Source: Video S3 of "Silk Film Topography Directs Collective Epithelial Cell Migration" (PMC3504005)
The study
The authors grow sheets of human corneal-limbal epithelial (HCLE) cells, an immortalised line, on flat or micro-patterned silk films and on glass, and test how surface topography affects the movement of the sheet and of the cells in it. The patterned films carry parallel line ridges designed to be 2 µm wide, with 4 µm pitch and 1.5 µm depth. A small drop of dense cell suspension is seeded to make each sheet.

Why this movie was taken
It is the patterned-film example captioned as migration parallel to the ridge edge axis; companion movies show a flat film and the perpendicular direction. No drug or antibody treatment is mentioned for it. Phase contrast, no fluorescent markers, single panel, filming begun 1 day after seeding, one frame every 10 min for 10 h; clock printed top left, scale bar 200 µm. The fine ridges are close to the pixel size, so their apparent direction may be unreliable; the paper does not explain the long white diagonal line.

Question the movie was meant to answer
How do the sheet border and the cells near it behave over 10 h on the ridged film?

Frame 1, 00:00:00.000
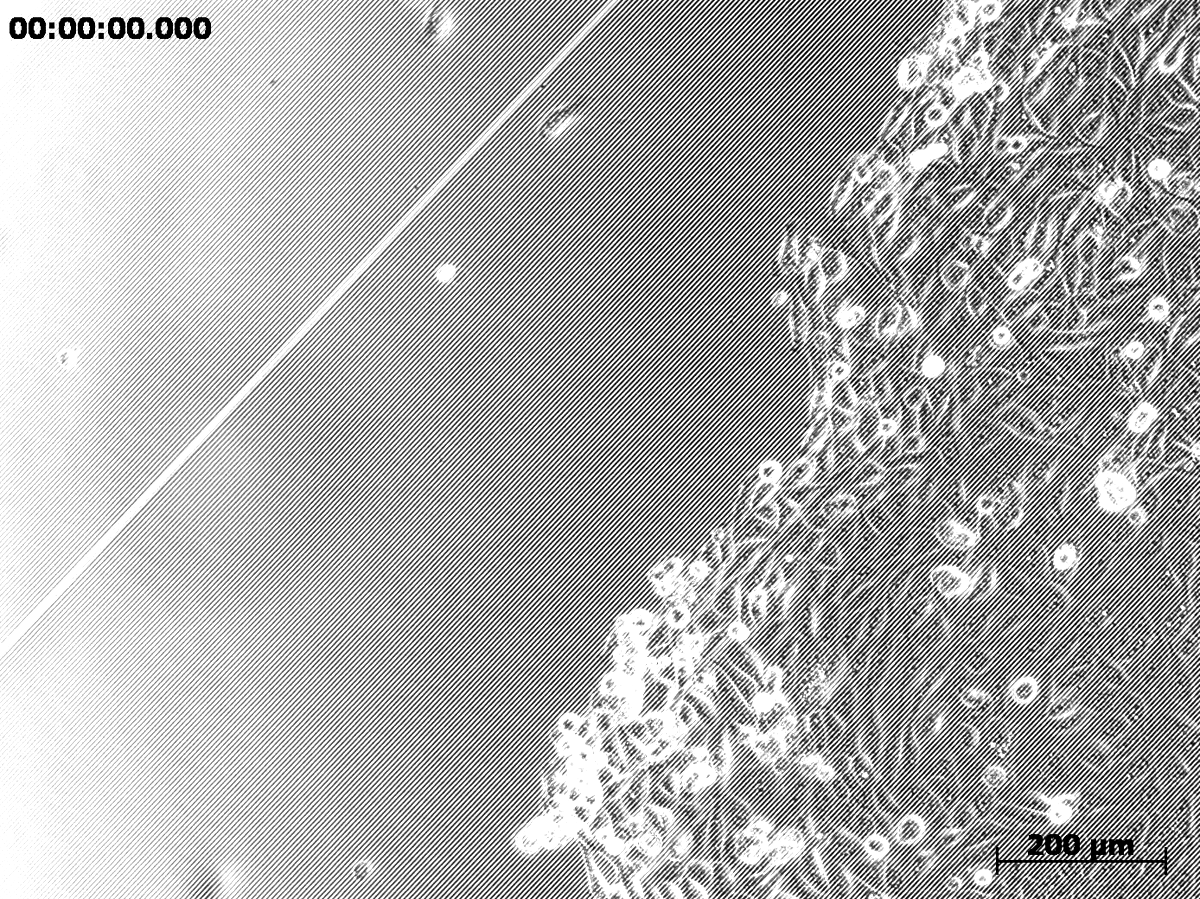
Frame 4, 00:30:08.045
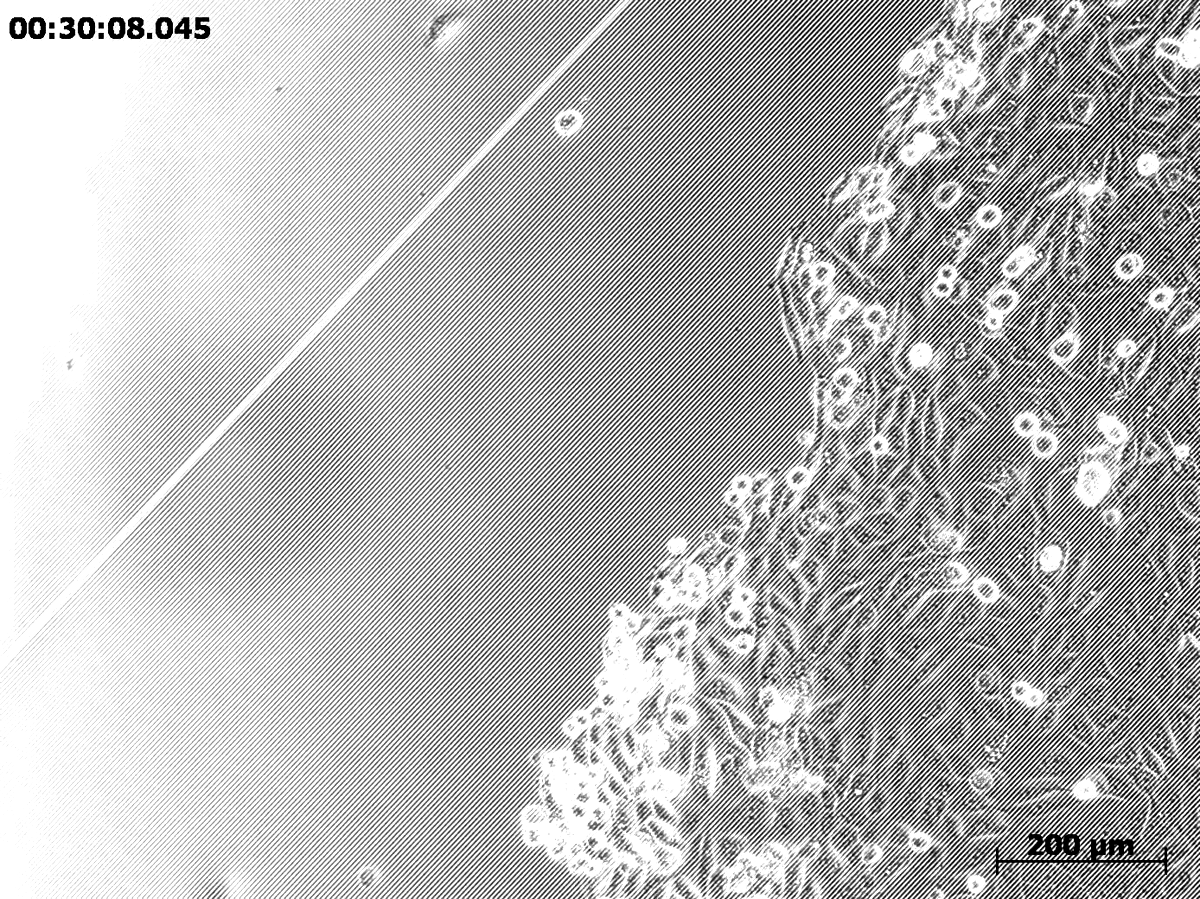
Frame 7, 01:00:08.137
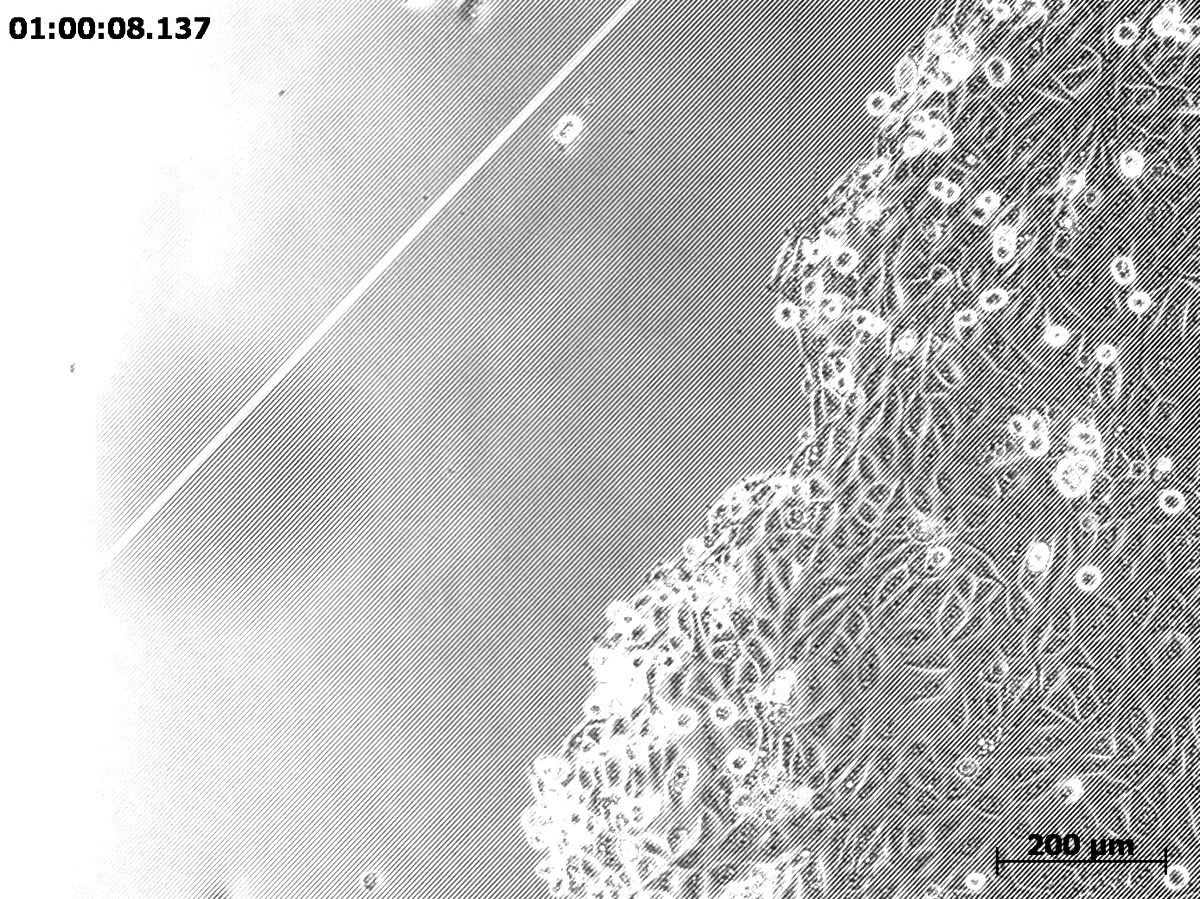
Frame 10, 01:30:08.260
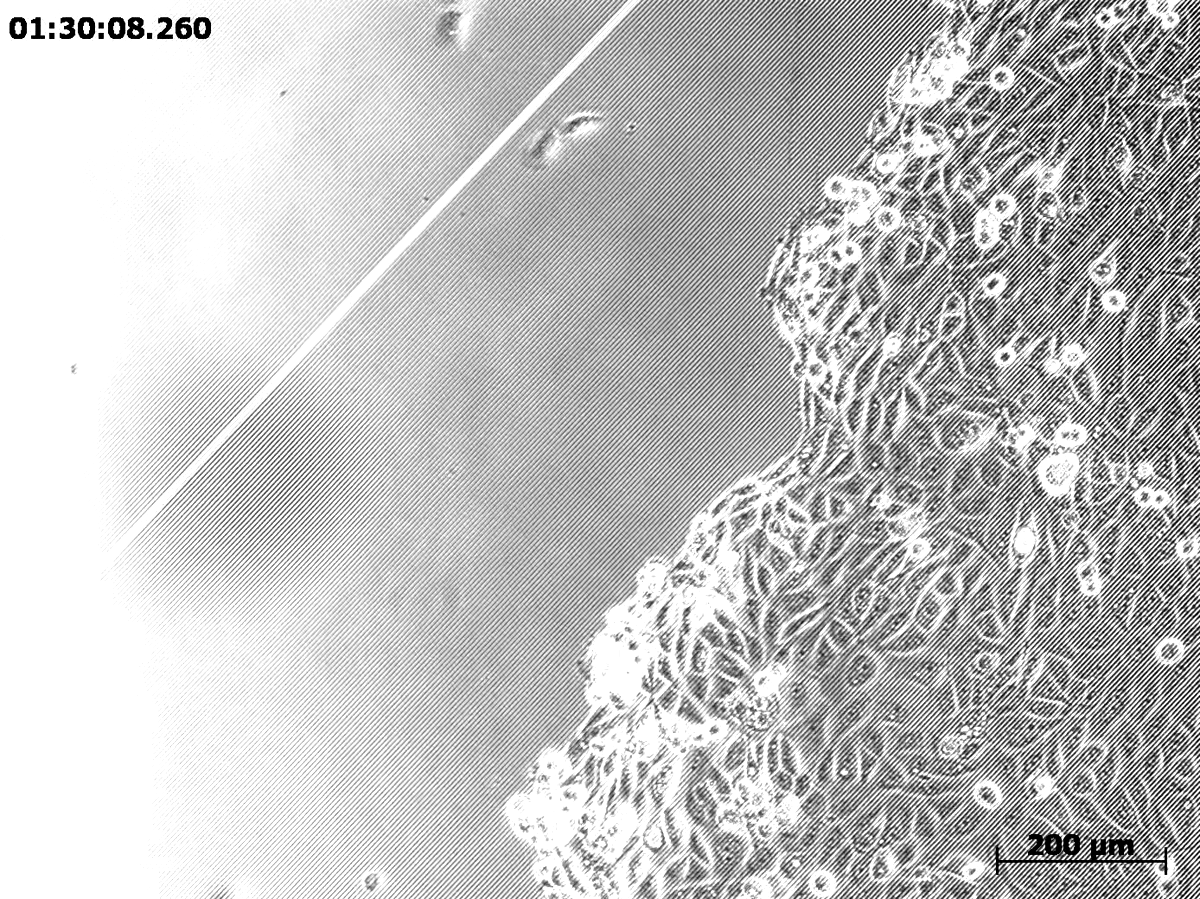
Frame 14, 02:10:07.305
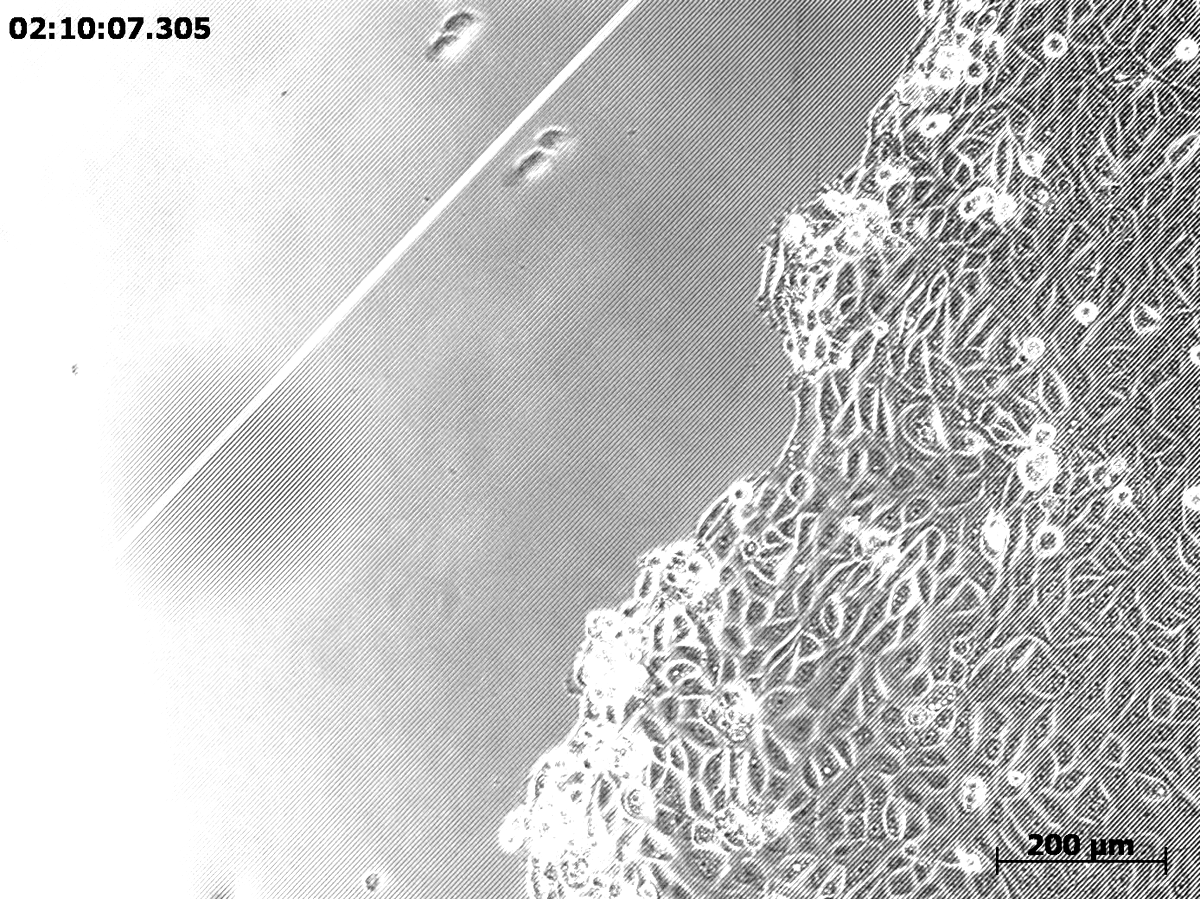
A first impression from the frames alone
Interior cells cross the ridges readily while the free edge barely moves. Deep cells and the clump travel mostly across the ridges at roughly 20-30 µm per 30 min early on, while the notch gains only about 65-80 µm in 10 h. If ridges simply blocked crossing, the interior should be slow too. A guess is that the hindrance acts mainly at the free edge, where new adhesions must form on bare ridged silk, while inner cells move on surface already occupied or conditioned. Alternatives are sideways diversion, compaction, or bright cells riding over a slower layer.

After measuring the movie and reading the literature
Inner cells outrun the sheet border, early only
In this one movie of a cell sheet spreading across fine ridges, inner cells moved outward about four times faster than the free border for the first three hours and then lost that lead; the same lead, but smaller, is seen in the two comparison movies, so the ridges are not proven to be the cause.

What could not be tested comes first. There is one movie per condition, no labelled nuclei, no section and no adhesion stain of this sheet, so cause is open. The flat-film test that could be run came out partly against the reader: early edge cells are slower outward than deep cells there too, in 16 of 18 intervals, and in 17 of 18 in S2.

In S3 the border lies roughly along the ridges, so the sheet must cross them. The caption says 'parallel', but ridge angle, border normal and Fig 5D, which shows this field as perpendicular, suggest that the S2 and S3 captions are swapped (inference).

The observation is real early. With 19 µm of stage drift removed, the front advances about 10 µm/h in the first three hours, cells 30-80 µm deep move outward at 19 µm/h and cells 200-400 µm deep at 41 µm/h. This holds in 17 of 18 intervals and 6 of 6 strips, and remains after removing bright windows. The notch gained 67 µm in ten hours, as the reader said.

It does not last. Deep across-ridge speed falls from 36 to 17 to about 0 µm/h, while movement along ridges continues at 17-20 µm/h. Late, the edge is slower across ridges in only 8 of 20 intervals. Setting an early rate against a ten-hour gain exaggerates the difference.

What differs from the companions is size: edge/deep ratio 0.46, against 0.79 on flat film and 0.83 in S2, with S3 and flat intervals overlapping. Edge cells are slower in total speed than deep cells only in S3 (0.78, against 1.17 and 1.10). S3 is also denser with crowded border clusters, so an enlarged generic gradient is as far as this goes.

Sideways diversion takes up much of the difference: across-ridge compression (-0.050/h) is mostly offset by stretching along ridges (+0.032/h). The conditioned-surface idea is untested, and the later stall of deep cells argues against it.

The paper already says central cells are less affected and ridges inhibit through border cells, and shows the turning tracks. It also reports aligned actin inside the sheet, which weakens a pure border account. It does not plot speed against depth. An inward-spreading stall, suggested by pooled means, was clean in 0 of 3 strips. Interest is therefore low.

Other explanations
1. Generic early sheet behaviour or droplet history, unrelated to ridges. For: same sign in 2 of 2 companions; S3 denser at frame 1 (about 18-20 blobs per 10^4 µm² against 12 and 15-17; crude proxy). Against: larger size in S3 and opposite speed ratio. About 0.35 as the sole cause.

2. Sideways diversion with some compaction. It describes how the speed difference is taken up and fits either cause; supported by the strain terms, while blob counts show little sustained rise. About 0.7 as a component.

3. Inner cells move on occupied or conditioned surface. Untested. Against: deep crossing falls to near zero on that same surface. About 0.07 as the main cause.

4. Bright loose cells riding over a slow layer. Against: 20.5 vs 37.2 µm/h across ridges remains after removing bright windows. No section available. About 0.07; the clump alone may ride on top.

5. Artefact of drift, ridge locking or edge windows. Against: substrate marks, exact control, windows beyond 30 µm. A small shared edge bias could contribute, since all three movies show the same sign. About 0.08.

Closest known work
Nearest: PMC3504005 (source, opened). Same film, cells and conclusion, with tracks of this very field. Left as new: only the speed-by-depth and time profile of one movie.

PMC7501301 (opened): MDCK wounds on 1 µm relief close worse when ridges run along the wound, velocities then correlate more along the border, with unjamming then jamming. There the rear, set 300 µm deep, moved about four times SLOWER than the border, the opposite gradient, in that orientation, apparently in its second stage (53 h).

PMC5618285 (opened, passages): lens epithelial sheets strongly slowed across grooves; no interior profile in the passages read.

PMC9120158 (opened, passages): streams along grooves in unwounded endothelium.

PMC7283219 (not opened, abstract only): jamming and stratification in cultured corneal sheets without ridges.

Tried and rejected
First depth tables used masks broken at the image border; redone. Phase-correlation drift and background PIV drift for S3 were unreliable; replaced by specks. First synthetic control was contaminated; replaced. My earlier claim that the contrast is absent in the companions was too strong: the sign repeats in 2 of 2. My earlier inward-spreading jam did not hold in separate strips. Ridge aliasing is unlikely: about 4.3 µm fits the 4 µm design and Fig 5D draws the same axis. Blob counts are only a rough density proxy.

